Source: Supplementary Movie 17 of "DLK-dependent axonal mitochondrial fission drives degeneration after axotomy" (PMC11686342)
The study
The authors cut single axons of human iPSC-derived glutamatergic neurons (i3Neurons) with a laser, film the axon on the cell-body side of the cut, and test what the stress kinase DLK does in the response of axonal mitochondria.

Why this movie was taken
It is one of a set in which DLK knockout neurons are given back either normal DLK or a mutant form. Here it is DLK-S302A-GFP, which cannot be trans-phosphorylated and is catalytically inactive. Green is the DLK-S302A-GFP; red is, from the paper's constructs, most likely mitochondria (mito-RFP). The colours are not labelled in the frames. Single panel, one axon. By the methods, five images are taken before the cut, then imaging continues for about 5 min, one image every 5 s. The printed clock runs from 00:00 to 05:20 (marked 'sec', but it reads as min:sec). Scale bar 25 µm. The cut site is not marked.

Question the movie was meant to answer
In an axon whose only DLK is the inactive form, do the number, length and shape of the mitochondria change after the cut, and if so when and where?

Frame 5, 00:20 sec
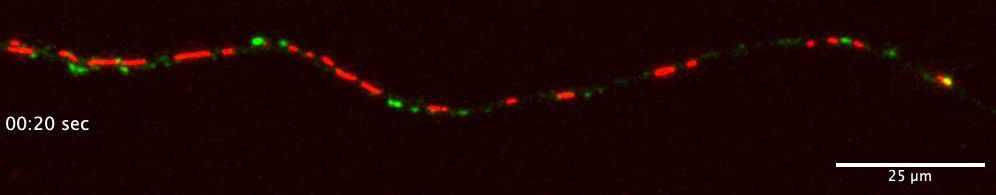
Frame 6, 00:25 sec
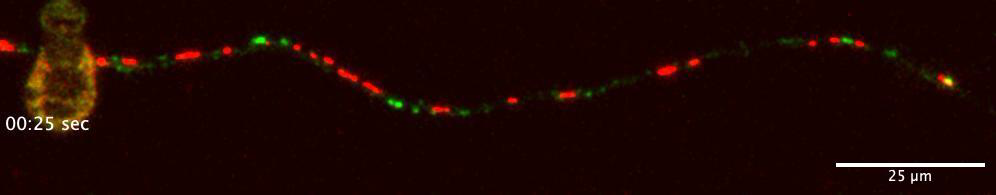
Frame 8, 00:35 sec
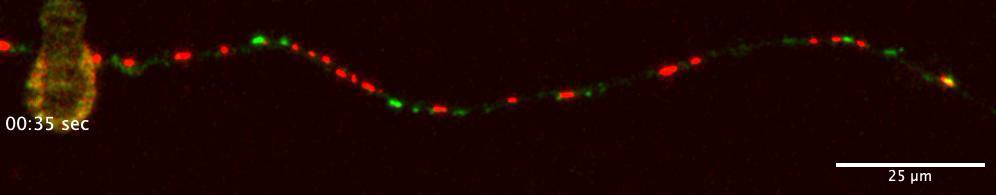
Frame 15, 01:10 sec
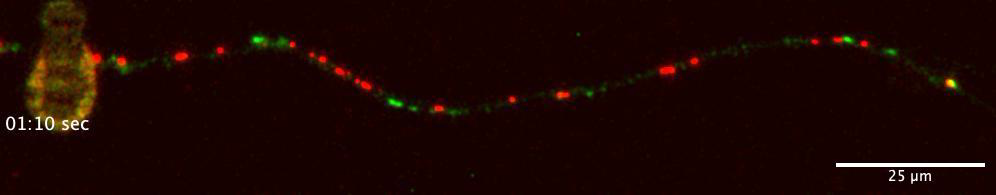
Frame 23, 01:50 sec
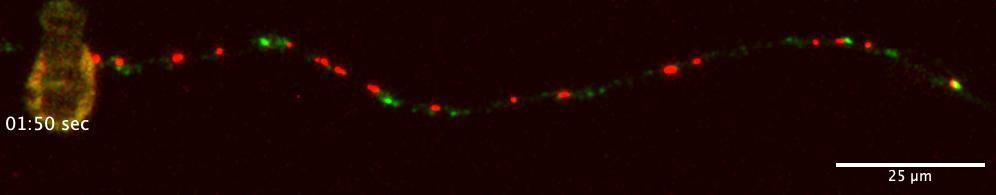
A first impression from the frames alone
Mitochondria shorten and round up without fragments, near the cut first and later at a distance, with DLK present only in its inactive form. Frames: rods within about 20 µm of the cut are shorter in the first post-cut image. The 6 µm rod becomes a body of about 3 µm by 00:35 and then a round dot, with no visible daughters. Bodies 60–80 µm away round up by 01:10–02:45, and none regains length by 05:20. Established knowledge: calcium entry and loss of membrane potential can round mitochondria without Drp1-driven division. Inference: the axon has a fast contraction response, separate from fission and independent of DLK catalysis, that spreads from the wound. Reduced length alone could be mistaken for fission. A rod folding into a ring is an untested alternative, since a dot at this resolution may be a sphere or a ring.

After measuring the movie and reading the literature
Cut axons' mitochondria shorten without active DLK
In one cut human axon whose only DLK is the inactive form, 10 of 12 long mitochondria shortened, those nearest the wound within seconds, and most of those inspected rounded up without visibly splitting; what drives this is untested.

The axon in this movie carries only the catalytically inactive form of DLK, yet its mitochondria change shape after the cut. Ten of 12 long bodies end below 80% of their starting length. A rod about 20 µm from the wound holds 6.7-6.8 µm for five frames, then measures 4.4, 3.3 and 3.0 µm in the next three and ends as a round body of 1.7 µm. It widens as it shortens and leaves an empty track without a visible daughter. In frame 8, at most 15 s after the cut, the bodies nearest the wound have lost most (rho 0.92, n=12).

Several results limit this. Division is not absent: a rod at about 46 µm splits, another at 50 µm may, and 8 of 10 bodies inspected show no daughter. The response reaches at least 147 µm and is not a clean front. The display is clipped and there is some bleaching, so conservation of mitochondrial signal cannot be tested. By frame 8 only three of nine bodies are clearly shorter than a fading control allows, though all nine pass it later.

Other movies, one axon each, shorten by the end: C127S 9 of 10 bodies, DLK knockout 8 of 8. But the knockout shows no shortening at frame 10 (1.01), so a response within seconds is seen in two of three DLK-deficient axons. With BAPTA 3 of 6 bodies still shorten, in a movie that brightens at the cut. Two further files shorten too but appear exchanged relative to their titles.

The paper states that mitochondria shrink rapidly after axotomy and plots length in unmodified neurons. For every DLK condition it plots particle number alone. Its knockout panel shows shorter, rounder mitochondria at five minutes, without comment. So shrinkage is reported; its persistence without active DLK is visible but, in what I read, unstated.

The nearest paper opened found axotomy-induced shortening that needs the calcium uniporter and is blocked by a DRP1 inhibitor, over 30 min or more, which argues against a DRP1-free change. Calcium-driven shape transition and contraction of uninjured axonal mitochondria are also known. The best reading is a whole-organelle contraction that does not need DLK catalysis, with limited scission alongside. Shortening is seen; its cause is untested. DRP1, calcium, the uniporter and membrane potential were not manipulated or measured in this axon, and spheres cannot be told from rings. The simplest next step is to remeasure length, not number, in the authors' existing 23-31 axons per DLK condition and in their DRP1 knockdown set.

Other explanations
1. Ordinary fission with daughters leaving or fading. For: a split at 46 µm and a possible one at 50 µm. Against: 8 of 10 bodies show no daughter; particle count 18 -> 14, although merging and fading also lower that count. About 12% as main cause.
2. Bleaching, defocus or clipped display. For: 7% area loss before the cut; displayed signal falls with length; for 4 of 9 bodies the frame-8 length is within the fading control. Against: no pre-cut trend in near rods; aspect ratio collapses; near rods shorten far beyond the control. About 5% for the near, early change; likely contributes to the late, far one.
3. Axon retraction or bulk compression. For: drift of several µm. Against: spacing and green puncta do not shrink two- to three-fold in 10 s. About 5%.
4. DLK-independent DRP1 constriction without resolved scission. Not tested; about 13%.
5. Ring formation or permeability-transition swelling. Not separable from contraction at this resolution; variants of the best reading.

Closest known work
Nearest opened: PMC8209475. Axotomy shortens axonal mitochondria, more near the injury, needing the calcium uniporter; mDivi-1 blocks it and it is read as DRP1 fission. Same: shortening, proximity, calcium. Differs: 30 min to hours, and assigned to fission. This counts against a DRP1-free contraction. Left as new: shortening over seconds in an axon with only inactive DLK, with no visible daughter for 8 of 10 bodies.
PMC11686342 (source, opened): rapid shrinkage in unmodified neurons; no length measured after injury without active DLK.
PMC6798875 (opened): calcium-induced mitochondrial shape transition in fibroblasts, citing Nemani 2018 (PMC5973819, not available; its DRP1 independence is from memory).
PMC4802380 (abstract only): axonal mitochondria shorten and re-elongate with redox signals, uninjured. Its parent paper (Breckwoldt 2014, from memory) was not available.
PMC8612704 (passages): early calcium after laser axotomy; no shape measure in them.
PMC9915495 (preprint): not opened.

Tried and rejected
Signal conservation per body: unusable, display clipped. A smooth travelling front: rejected, the 147 µm body rounds before those at 83 and 100 µm. BAPTA as a calcium control: rejected, display brightens at the cut. Movie 14 versus 15 as inhibitor versus rescue: rejected, contents and titles do not match. Early shortening in the DLK KO: not found (1.01 at frame 10). The first multi-movie script failed on Movie 16 and was redone with fixed channels. Repeated frames: none in the main, 12, 15 and 16 movies.

